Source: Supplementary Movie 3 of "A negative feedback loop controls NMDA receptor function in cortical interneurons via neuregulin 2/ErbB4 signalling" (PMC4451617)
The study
The authors use cultured rat hippocampal neurons and acute mouse brain slices to test how NMDA receptors, which respond to glutamate, and NRG2, a ligand of the receptor ErbB4, affect each other.

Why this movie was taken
It is the receptor-blocker half of a pair; the other movie shows glutamate without blocker. Live neurons, infected at 3 days in vitro with a virus carrying human NRG2 fused to the fluorescent protein Venus, are filmed at 21 days on a spinning disk microscope at 37 °C. Yellow is presumably Venus-NRG2, which forms clusters on cell bodies and proximal dendrites; Venus sits in the extracellular part of the protein. AP5 (50 µM, NMDA receptor blocker) is present during a 5 min baseline, then 20 µM glutamate is added for 10 min. One frame every 30 s; the printed clock appears to be min:s. Single panel, no scale bar seen. The file opens with a text card.

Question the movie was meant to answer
With NMDA receptors blocked, does Venus-NRG2 fluorescence change over the recording, including after glutamate is added, and if so when and where?

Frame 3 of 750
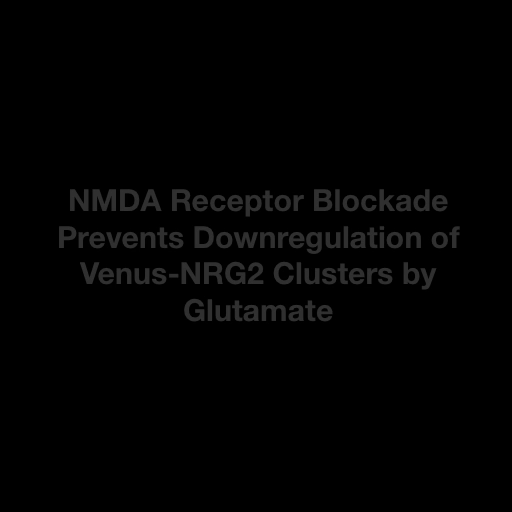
Cultured hippocampal neurons carry NRG2 as a membrane-spanning precursor, which gathers in clusters on the cell body and proximal dendrites. Its extracellular part includes the EGF-like domain that activates ErbB4, a receptor that in hippocampus is found mainly on GABAergic interneurons. Proteases can cut such precursors to release that domain. Glutamate normally opens NMDA receptors once depolarization relieves their magnesium block, and the calcium that enters could control whether NRG2 stays clustered, disperses or is shed.

AP5 competes with glutamate for its site on the NMDA receptor but leaves AMPA, kainate and metabotropic receptors able to respond. The experiment therefore asks whether glutamate can still alter the clusters without the NMDA receptor route. Because Venus sits on the extracellular side, a cluster could dim through shedding, dispersal along the membrane, or internalization into acidic compartments that quench Venus; bleaching must also be considered. Steady clusters would suggest that the NRG2 response needs NMDA receptors, when set against the unblocked movie.

No neuron is visible yet, so the clusters' starting state is unknown. The opening card announces that blockade prevents glutamate's downregulation of Venus-NRG2; that is the authors' conclusion, still to be checked against the baseline and glutamate periods.

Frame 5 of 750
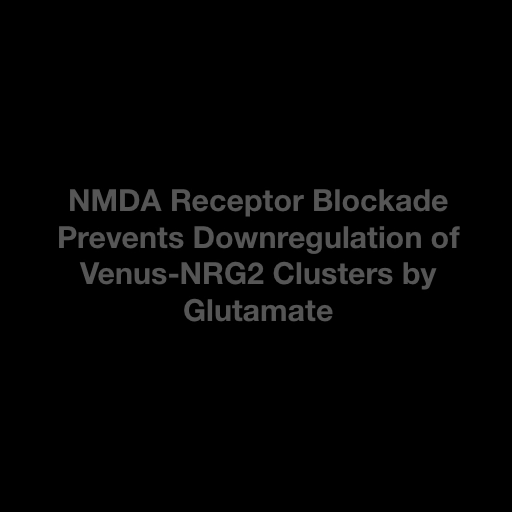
The neurons and their NRG2 clusters are still out of view, because only the title card is brightening, so this interval says nothing yet about how Venus-NRG2 behaves under AP5 or glutamate. The experiment's clock has not started either.

When the cells appear, the AP5 baseline will matter most at first. Any drift in Venus-NRG2 during those 5 min would reflect bleaching, focus change or ongoing turnover of the precursor, since no glutamate has been added. Only a change in the clusters' fading that begins after glutamate arrives, on the cell body or proximal dendrites, would point to a response that bypasses NMDA receptors, for example through AMPA or metabotropic receptors.

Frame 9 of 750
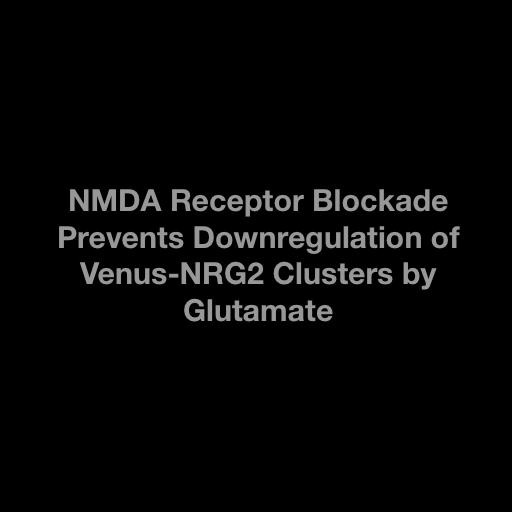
The neurons are still not in view; only the title card has brightened further, so nothing has been learned yet about Venus-NRG2 under AP5.

One limit on what the cells can show is worth setting out before they appear. AP5 is a competitive antagonist, so glutamate could in principle displace it. At 50 µM AP5 against 20 µM glutamate, most NMDA receptors should stay blocked, because AP5 binds with roughly low-micromolar affinity, but glutamate binds about as tightly or somewhat more so, and a minority of receptors could still open. A small, late loss of clusters after glutamate would therefore not by itself prove a route through AMPA or metabotropic receptors, which corrects my earlier note that such a change would point to a bypass; leftover NMDA receptor current could also produce it.

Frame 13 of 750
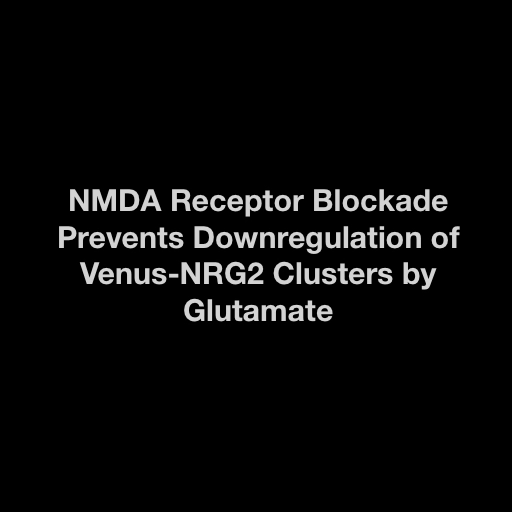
The neurons remain out of view while the title card brightens, so there is still no evidence about Venus-NRG2 under AP5, and the AP5 baseline has not begun.

A comparison from other work may help in reading the clusters when they appear. In hippocampal neurons, the potassium channel Kv2.1 also clusters on cell bodies and proximal dendrites, at sites where endoplasmic reticulum lies close beneath the plasma membrane. Glutamate disperses those clusters within minutes, largely through calcium entry and the phosphatase calcineurin. If NRG2 is held at similar sites, which is a guess from this movie alone, calcium entering through NMDA receptors could loosen its anchoring on the time scale filmed here. Dispersal should spread Venus along nearby membrane, whereas shedding should remove it from the cell.

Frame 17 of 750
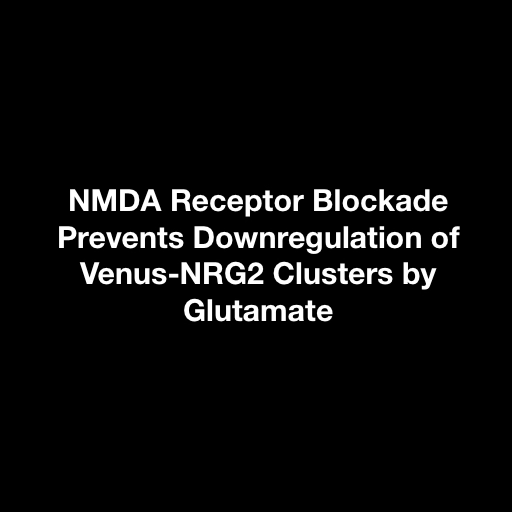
The neurons are still out of view. The title card has only reached full brightness, so there is still no evidence about Venus-NRG2, and neither the AP5 baseline nor the glutamate period has begun.

One more possibility bears on the baseline. By 21 days, cultured hippocampal neurons usually form active synaptic networks, so their own glutamate release may already open some NMDA receptors. If that activity normally removes some NRG2 from the clusters, AP5 would relieve the loss, and newly delivered precursor could make the clusters slowly brighten even before glutamate is added. This is a guess, and any gain over 5 min would probably be small and could be masked by bleaching. A steady baseline would therefore not show that NRG2 turnover had stopped, since delivery and loss could be in balance.

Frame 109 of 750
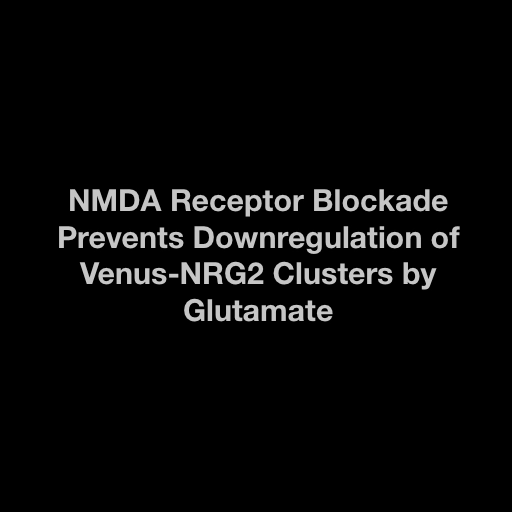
The neurons have still not appeared; the title card is now fading out, so Venus-NRG2 under AP5 remains unseen and no baseline or glutamate response can be judged.

One feature of the cells will matter once they come into view. The virus drives continued synthesis of the fusion protein, so some Venus-NRG2 in the cell body probably sits in the endoplasmic reticulum and Golgi on its way to the surface, with Venus facing the lumen of those compartments. That internal pool would be out of reach of shedding at the plasma membrane, and could keep the cell body fluorescent even if surface clusters were lost. Clusters along the cell edge and proximal dendrites should therefore report the surface precursor better than total cell-body brightness. Steady fluorescence deep in the cell body would be weak evidence that AP5 had protected NRG2.

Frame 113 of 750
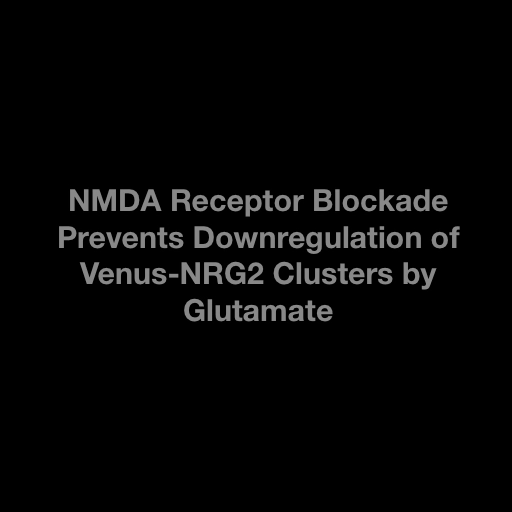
The neurons are still out of view while the title card fades further, so Venus-NRG2 remains unseen under AP5 and neither the baseline nor the glutamate response can be judged.

The route by which calcium enters may matter for what follows. With NMDA receptors blocked, glutamate should still depolarize these neurons through AMPA and kainate receptors, and in other work such depolarization opens voltage-gated calcium channels, including L-type channels on the cell body and proximal dendrites, where NRG2 clusters. AP5 therefore need not abolish every calcium rise near the clusters. If they hold steady after glutamate, calcium from these other sources was probably too small, too brief or in the wrong place to release NRG2. Without a calcium reporter, though, this movie could not tell those possibilities apart.

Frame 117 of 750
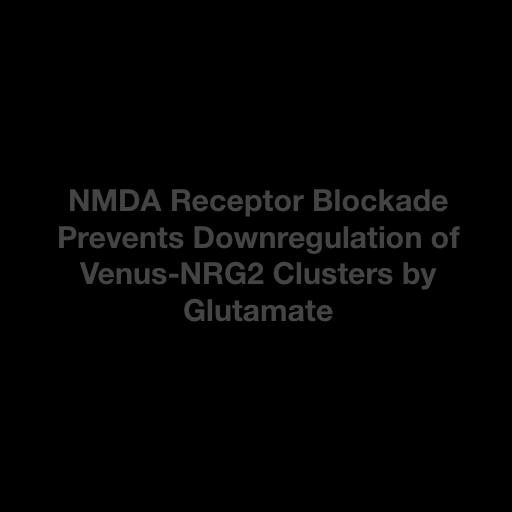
The neurons are still hidden while the title card fades almost to nothing, so the interval shows nothing about how Venus-NRG2 behaves under AP5, before or after glutamate.

One caution refines my earlier statement that shedding should remove Venus from the cell. NRG2 carries an immunoglobulin-like domain outside the membrane, and in the related NRG1 this domain binds heparan sulfate proteoglycans, which can hold released ligand near the cell surface. If NRG2 behaves the same way, which is a guess here, some cut Venus-NRG2 could linger around the cell body and proximal dendrites before washing away. Steady clusters after glutamate would therefore fit best with precursor that stays intact and anchored, but fluorescence alone could not prove that no cleavage occurred. A biochemical measure of intact and cut NRG2 would be needed to settle it.

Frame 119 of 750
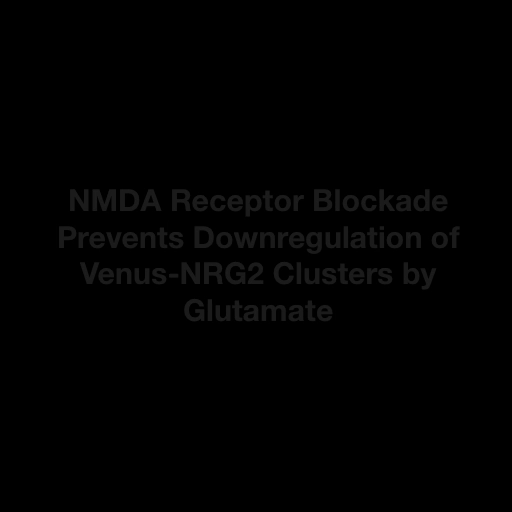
The neurons are still out of view as the last of the title card fades, so Venus-NRG2 has not yet been seen under AP5, and neither the baseline nor the glutamate response can be judged.

Cell swelling is one further response to watch for. In other work, glutamate can make neurons swell as sodium and chloride enter with water, and AMPA and kainate receptors can contribute to this even when NMDA receptors are blocked. Swelling could move NRG2 clusters on the cell body out of the thin optical section, so that they dim without any loss of the protein. If the cell outline and proximal dendrites keep their shape after glutamate, a change in cluster brightness would be easier to attribute to NRG2 itself.

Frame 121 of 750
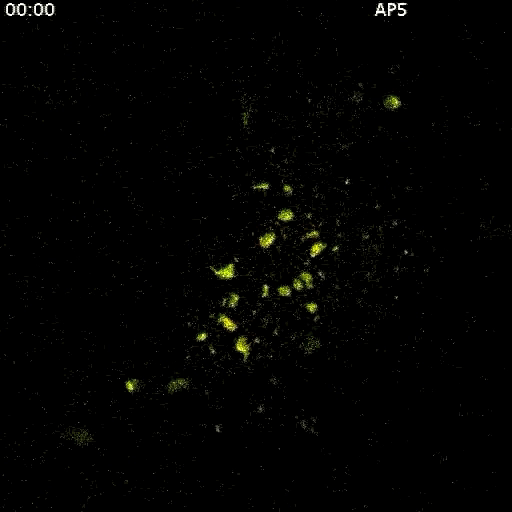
With NMDA receptors blocked and no glutamate added yet, NRG2 is held in large, separate clusters. At time zero under AP5, roughly fifteen to twenty bright Venus-NRG2 patches group over what is probably one neuron's cell body, and a few outliers probably lie on proximal dendrites. The patches fill the cell-body area instead of tracing its rim, so the optical section probably grazes the plasma membrane, where the precursor is seen face-on. Their sharp edges and the weak signal between them suggest that something anchors or traps NRG2 there, because freely diffusing protein would spread out.

My earlier worry about a bright internal pool is weakened, since no strong haze marks the endoplasmic reticulum or Golgi in this plane, though the display contrast may hide it. The same contrast could make dispersed NRG2 look lost, and swelling will be hard to judge because no cell outline shows. This single time point sets the reference for the baseline.

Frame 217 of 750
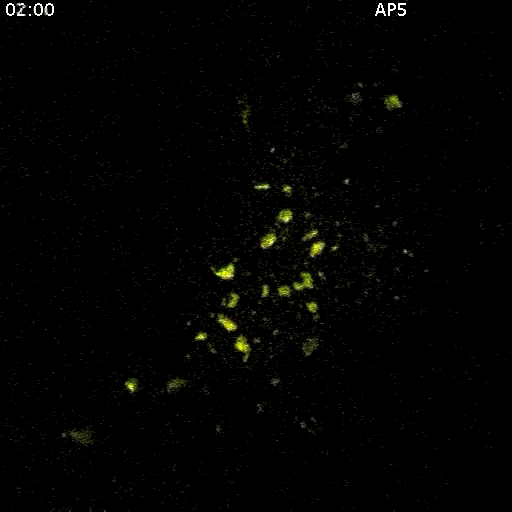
NRG2 stays anchored through the first two minutes of the AP5 baseline. Every large Venus-NRG2 patch on the presumed cell body, and each outlier probably on dendrites, keeps its place and approximate shape. Many endosomes or transport vesicles would probably have moved visibly in this time, so the fixed positions fit patches tethered at the plasma membrane, although stationary internal compartments remain possible. Individual NRG2 molecules could still exchange within patches that look still.

Two neighbouring patches near the middle of the cell body look joined by 2:00, having been distinguishable at the start. They may have shifted slightly or fused, but they lie too close together to be sure.

Bleaching and focus drift cause no loss so far, so a later loss would be easier to attribute to NRG2. The patches together gain about 6%, mostly in the first minute. That is the direction I suggested AP5 might favour, but neurons filmed without AP5 gain about as much over the same first minutes, so the rise is probably settling of the recording and not relief from NMDA receptor activity.

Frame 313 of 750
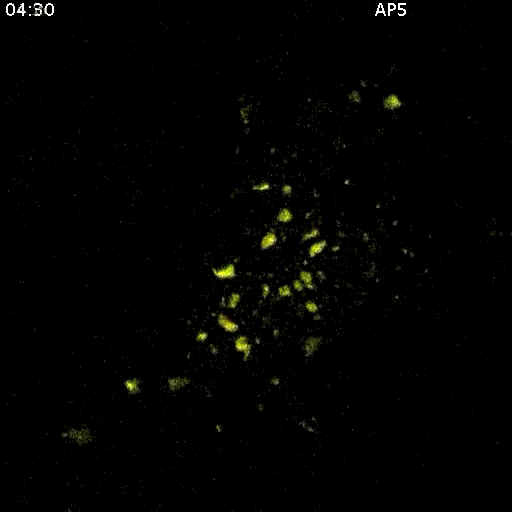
NRG2 remains anchored through the rest of the baseline seen so far: from 2:00 to 4:30 under AP5, every large Venus-NRG2 patch on the presumed cell body, and each outlier probably on dendrites, holds its position and close to its starting brightness. Patch edges change only slightly, no more than they flicker between neighbouring time points.

The two neighbouring patches that looked joined at 2:00 are distinguishable again by 3:00 and stay so, which corrects my suggestion that they may have fused; they are probably separate anchoring sites lying near the resolution limit.

Four and a half minutes without visible loss means that bleaching, focus drift and spontaneous shedding are all small at this sampling. It does not show that AP5 protects NRG2, because no glutamate has been added and unblocked neurons might be just as steady at rest. Any clear dimming after glutamate should therefore stand out against this reference.

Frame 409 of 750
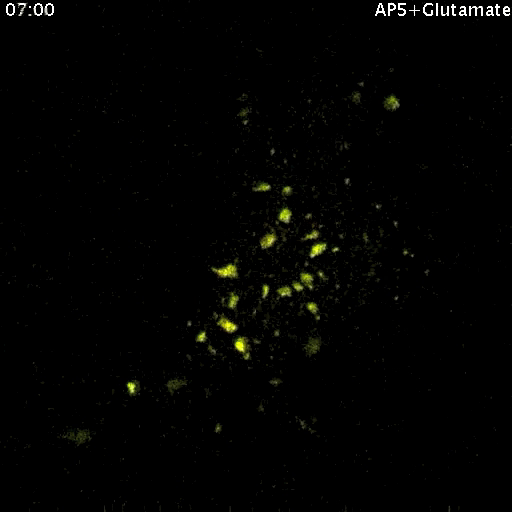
With NMDA receptors blocked, NRG2 stays clustered through the first minutes of glutamate. The label changes between 5:00 and 5:30, and at 7:00 every large Venus-NRG2 patch on the presumed cell body is still in place. None breaks up, and no lasting halo of spreading signal appears around them.

The response is not flat. At 5:30 about half of the twenty large patches dim by more than a tenth, and their summed signal falls to 0.86 of baseline. The distant outlier loses about half its brightness, one patch in the upper cell body loses about a third, and soft, probably out-of-focus patches dim too, while others, including one at the lower end of the cell body, hold. The sum then climbs back to 0.98 by 7:00, although the outlier is still at about three quarters. Shedding would not readily reverse this quickly, so a focus shift or tilt when glutamate was added is the likeliest cause; slight swelling is possible.

In the unblocked movie the patches also dip only slightly at first, but then keep falling, to about 0.4 of baseline by 7:00. The two cells therefore part after 5:30: without NMDA receptor signalling, glutamate probably cannot release NRG2 from its anchors within two minutes.

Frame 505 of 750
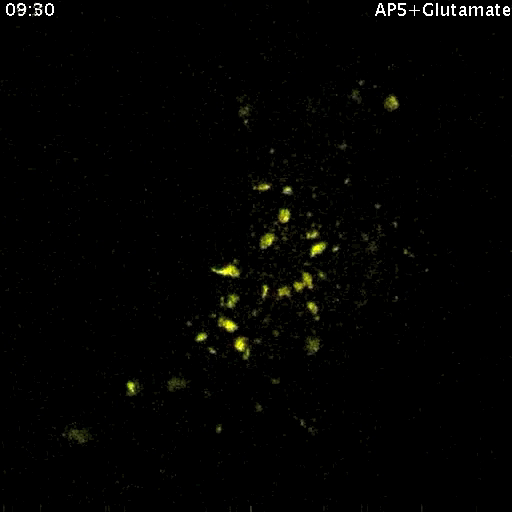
NRG2 stays anchored four and a half minutes or so into glutamate, so the slower loss I left open has not appeared while NMDA receptors are blocked. From 7:00 to 9:30 every large Venus-NRG2 patch on the presumed cell body persists in place, and their summed signal sits at 1.00 to 1.03 of baseline. In the unblocked movie the same measure has fallen below 0.2 by this time.

The distant outlier, still at about three quarters of its baseline brightness at 7:00, dips a little and then recovers to almost nine tenths by 9:30. Cut protein would not return to the same site so readily, so a focus shift or slight swelling that is slowly relaxing fits better than shedding. One soft patch next to the outlier at the opposite end of the cell remains near 0.8, so the plane may not be fully restored.

Any NMDA receptors escaping AP5, and the AMPA, kainate and metabotropic receptors left free, therefore do not release NRG2 here. AMPA and kainate receptors desensitize in sustained glutamate, and transporters may lower its concentration, so their drive could be weak by now; without a calcium reporter this movie cannot tell how strongly the neuron was activated.

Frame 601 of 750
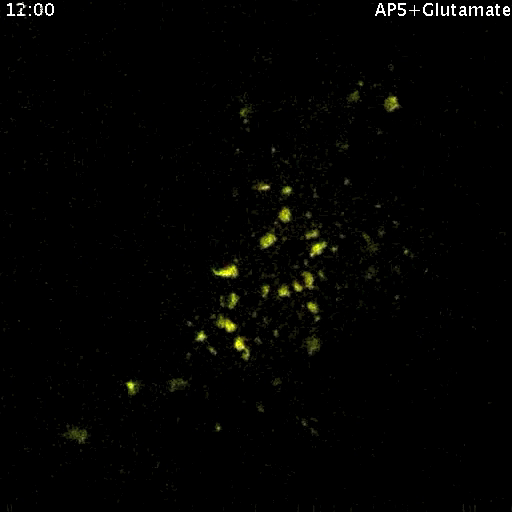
NRG2 remains clustered about seven minutes into glutamate with NMDA receptors blocked. From 9:30 to 12:00 every large Venus-NRG2 patch on the presumed cell body keeps its place and its total brightness, as do the outliers probably on dendrites, and the distant outlier that dimmed at 5:30 is back at its baseline level by 12:00. That recovery argues strongly that its NRG2 was never lost.

The change in this interval is inside and around the patches. At the lower end of the cell body, one patch's tail brightens toward a spot of its own while the patch as a whole keeps its signal, which could be NRG2 redistributing between neighbouring anchoring sites or a tilted membrane coming into the plane. A few faint puncta beside one flank of the cell also reach about twice their baseline; they lie among soft, out-of-focus signal, so a focus change could produce this too.

Internalization, which often takes several minutes, should have begun to move NRG2 out of the patches by now, so it too is probably slow here. In other work glutamate disperses Kv2.1 clusters through calcium and calcineurin, and blocking ionotropic glutamate receptors prevents it (PMC6380216). NRG2 is lost from its junctions by a similar dephosphorylation, which AP5 blocks (PMC9917868), so AP5 has probably kept this signal too low here to loosen the anchor.

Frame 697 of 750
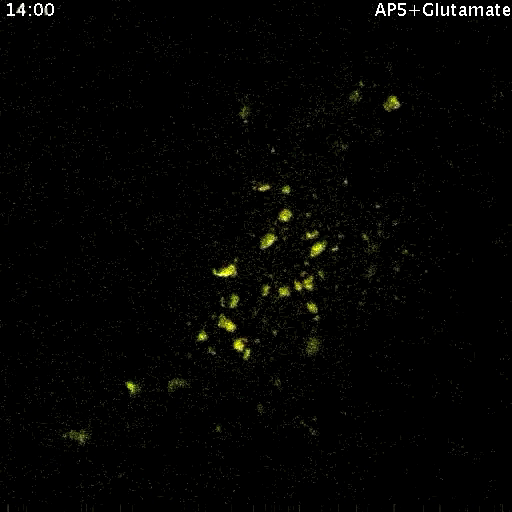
NRG2 remains anchored close to nine minutes into glutamate with NMDA receptors blocked. From 12:00 to 14:00 every large Venus-NRG2 patch on the presumed cell body, and each outlier probably on dendrites, keeps its place, and the summed signal of the large patches stays within a few percent of baseline. At the lower end of the cell body the brightening tail now stands clearly apart from its parent patch as a second spot, without loss from the pair, so NRG2 may be rearranging locally while staying clustered.

A fine grain appears abruptly at 14:00, but it extends well beyond the cell while the patches stay bright, so it is image noise, not NRG2 dispersing along the membrane.

The case against internalization rests more on the fixed positions than on brightness: Venus is only partly quenched at the mild acidity of early endosomes, so newly internalized protein could stay fluorescent. The patches' persistence fits NRG2 staying tethered at the surface, with slow turnover or balanced exchange still possible.

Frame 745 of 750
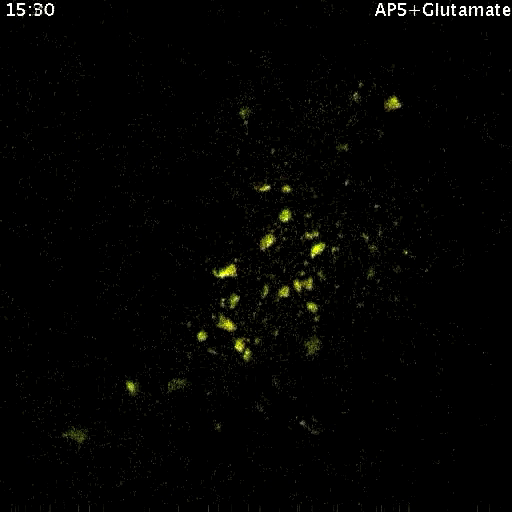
NRG2 is still anchored about ten minutes into glutamate, so with NMDA receptors blocked this neuron reaches the end of the recording without net loss of its clusters. From 14:00 to 15:30 every large Venus-NRG2 patch on the presumed cell body, and each outlier probably on dendrites, keeps its place, and their summed signal at 15:30 is about 0.99 of baseline. One small mid-cell patch is about a quarter weaker in this last time point alone, which may be flicker.

The only drop in the cell as a whole remains the dip at 5:30, which reversed within about two minutes; a soft, probably out-of-focus patch that has stayed near three quarters is the main exception, while other soft patches are now brighter than at the start. Opposite changes in soft patches fit a slightly altered focal plane better than shedding. Balanced exchange could still escape notice.

In the unblocked movie the same measure ends near 0.15 of baseline, so NMDA receptor signalling is probably what releases NRG2. AP5 bathes the whole culture, so the receptors that matter could sit on this neuron or on its partners; one cell per condition in one optical plane cannot distinguish these.

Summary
NRG2 is made as a membrane-spanning precursor that clusters on the neuron's cell body and proximal dendrites, and cutting it can release the domain that activates ErbB4. In this movie AP5 blocks NMDA receptors while other glutamate receptors remain available.

At 0:00 Venus-NRG2 forms roughly twenty large patches, most over what is probably one cell body, with outliers probably on dendrites. They hold position through the baseline, and their summed signal rises a few percent, so bleaching and spontaneous loss are small. Glutamate arrives between 5:00 and 5:30. At 5:30 about half the patches dim and the sum drops to 0.86 of baseline; it is back to 0.98 by 7:00 and 1.0 by 7:30. The distant outlier, which lost half its brightness, returns to baseline by 12:00. This argues against shedding and for a focus shift or slight swelling.

The large patches then persist to 15:30. NRG2 therefore probably stays anchored at the surface, although balanced exchange would look the same.

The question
With NMDA receptors blocked, Venus-NRG2 shows no sustained net loss, before or after glutamate. The large patches at 0:00 and 4:30 (frames 121 and 313) are in place at 7:00, 12:00 and 15:30 (frames 409, 601 and 745), and the summed signal ends at 0.99 of baseline. The exceptions are the reversible dip at 5:30 and one soft, probably out-of-focus patch that stays near three quarters.

The same measure in the unblocked movie falls to 0.61 at 6:00, 0.39 at 7:00 and about 0.15 at 15:30, so it can detect loss, and glutamate acted in that experiment. Signal between the unblocked cell's clusters rises briefly as they fade, which suggests dispersal accompanies loss. The pair supports the claim that blockade prevents the loss, but with one displayed cell per condition and no proof that glutamate activated this neuron.

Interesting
First, the large patches stay fixed for over 15 min, which suggests a stable site. In later work NRG2 clusters at junctions between endoplasmic reticulum and plasma membrane by binding the tether VAP, and NMDA receptor activation weakens that binding through dephosphorylation, an effect AP5 blocks (PMC9917868). I am confident that the patches stay put; that these are such junctions is probable, not shown here. Clustered Kv2.1 can be mobile within a fixed cluster (PMC6380216), so bleaching single patches would test whether NRG2 exchanges.

Second, the first frame after glutamate shows a dip of similar size in both movies (0.86 here, 0.91 unblocked), and only the later course differs. Adding solution probably disturbs focus, so the earliest response is hard to read. Confidence is moderate; adding solution without glutamate, or imaging a stack, would test it.

Third, patches seem to have substructure. Two mid-cell neighbours look joined around 2:00 and again around 9:30, which is probably the resolution limit. A lower patch's tail, continuous throughout the baseline, brightens after glutamate into a separate spot by 14:00 while the total is unchanged, so NRG2 may rearrange between sites without being lost. A few faint puncta on one flank also about double from around 11:00, and the small puncta as a group do not decline. Confidence is low to moderate, because a tilted focal plane could cause both; super-resolution imaging with and without glutamate could test it.

